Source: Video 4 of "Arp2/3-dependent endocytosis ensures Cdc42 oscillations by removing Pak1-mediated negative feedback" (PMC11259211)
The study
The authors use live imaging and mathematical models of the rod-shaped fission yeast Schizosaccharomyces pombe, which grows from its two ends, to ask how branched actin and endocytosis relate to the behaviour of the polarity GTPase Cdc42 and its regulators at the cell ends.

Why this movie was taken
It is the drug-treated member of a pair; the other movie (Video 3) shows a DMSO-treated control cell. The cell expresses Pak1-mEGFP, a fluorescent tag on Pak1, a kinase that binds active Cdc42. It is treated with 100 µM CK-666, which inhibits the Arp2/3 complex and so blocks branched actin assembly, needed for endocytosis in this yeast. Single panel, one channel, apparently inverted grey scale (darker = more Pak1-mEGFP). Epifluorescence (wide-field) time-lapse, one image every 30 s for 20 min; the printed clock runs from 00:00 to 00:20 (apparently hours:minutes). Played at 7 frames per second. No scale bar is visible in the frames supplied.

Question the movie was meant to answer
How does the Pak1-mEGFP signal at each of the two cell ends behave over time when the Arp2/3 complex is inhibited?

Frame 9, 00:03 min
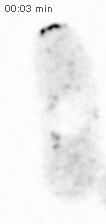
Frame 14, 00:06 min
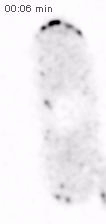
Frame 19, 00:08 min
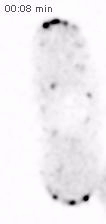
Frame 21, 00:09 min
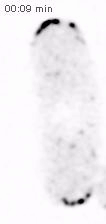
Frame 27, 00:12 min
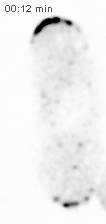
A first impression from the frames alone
A slow rise, plateau, collapse and handover of Pak1, possibly a stretched cycle rather than loss of oscillation. Seen: after 3.5 min the original tip leads until about 16 min, with its strongest band near 13 min. It then breaks up over about 4 min, and the second tip leads from about 17 to 20 min. Earlier work describes anticorrelated Cdc42 oscillations at the tips, and the notes on the DMSO control report faster dips and refills. Inference: slower accumulation or clearance of a negative-feedback component could turn a fast oscillation into a slow relaxation cycle, which differs from frozen polarity or random drift. One cell and less than two possible cycles cannot decide.

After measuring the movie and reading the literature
Slow Pak1 swell and collapse without branched actin
In the one drug-treated yeast cell filmed for this protein, the polarity kinase Pak1 builds up at one end for about ten minutes and then fades within about five, leaving the other end leading mainly by default; a single episode cannot show a stretched cycle, and the authors already propose longer, less regular cycles.

The first reader saw Pak1 rise slowly at one end of a CK-666-treated fission yeast cell, hold, collapse and pass to the other end, and suggested a stretched cycle rather than loss of oscillation. The tests that this would need are not passed: no period stands out from noise, the ends do not alternate in opposition, and one cell with one episode cannot repeat.

The outline is in the pixels. After removing three repeated frames there are 41 time points. The original tip empties at 2.5 min, refills, leads for 14 min, peaks at 13.0 min and is nearly empty by 17.5 min; the second tip then leads to the end. The top tip is slower than in the one DMSO Pak1 cell: lag-1 correlation 0.86 against 0.49, also after detrending and after dropping the first 7 min.

Several measurements go the other way. There is no plateau, only a bumpy climb and a faster fall. The second tip carries less Pak1 after the switch than while the first tip led (10.5 against 13.6), and the tips tend to rise together (r=+0.31), so it leads because the first empties. After scaling each tip by its mean, the longest lead is 4.5 min against 5.0 in the control. Relative fluctuations are larger than in the control, although absolute ones are smaller. The bottom tip is not slower after 7 min. The DMSO Cdc42 movie also contains a 14-min lead, and the CK-666 Cdc42 movie keeps one leader for its last 47 min. The first 6-7 min are confounded by focus settling; the late collapse survives the focus checks, though local tilt is possible.

Random noise with the same memory gives a 14-min lead in 29% of simulations. My best account is slow, irregular Pak1 turnover at one dominant end, with a slow cycle or a transient as live rivals. That CK-666 causes it in this cell is untested.

The idea is largely the authors' own. Their models space pulses further apart when the Pak1-like inhibitor detaches slowly (Figs 3C, S2C, 5D), Fig. 4 reports slower FRAP, and the review history says wavelength and periodicity can be longer and less consistent. Simulated pulses, however, jump up and decay slowly at one end, unlike this cell. The paper does not plot this cell's collapse and change of leader; Fig. S5A shows 10 min of what appears to be another cell. What is left as new is one descriptive episode in one cell. Many cells filmed for an hour would be needed.

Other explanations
1. Stretched relaxation cycle from slow Pak1 clearance (reader's idea), about 15%. For: Model 2 and Model 3 give more widely spaced pulses when the Pak1-like inhibitor detaches more slowly (Figs 3C, S2C, 5D); one-end traces in Fig. S4A also have longer spacing at lower Pak1 detachment; authors mention longer wavelength. Against: modelled pulses jump up and decay slowly and settle at one end; here the rise takes ~10 min, the fall ~4.5, the leader changes and r is positive. Fewer than two cycles seen.
2. Pre-steady transient (fresh drug, focus settling, light), about 20%. For: first 6-7 min change in both V4 and the control; no CK-666 incubation time is given in the Methods; both ends lose CRIB after 35+ min of drug according to the authors. Against: focus proxies stable during the collapse.
3. Purely an imaging artefact, about 5%. Against: one tip brightens while the other empties, outline stable.
4. Ordinary cell-to-cell variation unrelated to drug overlaps with the best reading and cannot be separated with 1 cell per condition; V1's 14 min lead favours it.

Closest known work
Nearest: PMC11259211 (the source paper, opened). Same drug and probe, and the idea of slower Pak1 removal giving longer, less regular, mostly one-ended pulses. What is left as new is only this cell's late collapse with a change of leader. PMC7464287 (opened, passages): fission-yeast model with tip oscillations (target period 4-6 min, citing earlier work), damped asymmetric states, and the suggestion that noise sustains fluctuations; no Arp2/3 perturbation in the passages read. PMC5206726 (not opened; abstract): slow negative feedback on fast positive feedback gives long-period relaxation oscillations in MAPK; different system. The original 2012 oscillation paper did not come up and was not read. Six searches gave nothing closer.

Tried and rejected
A check cropped the top tip (rows <26 blanked); its tip values are discarded. The automatic outline split V3 at the nucleus; V3 tip values come from fixed boxes, and V4 was re-measured with the same kind of boxes. Some V4 width and nucleus values in a check are unreliable. The top tip's 20.5 min spectral peak is just the record length. A strict anticorrelated handover was tested and rejected. Bleaching and global defocus were rejected as causes of the late collapse. A claim of longer relative dominance was dropped because mean-normalised leads do not differ from the control.

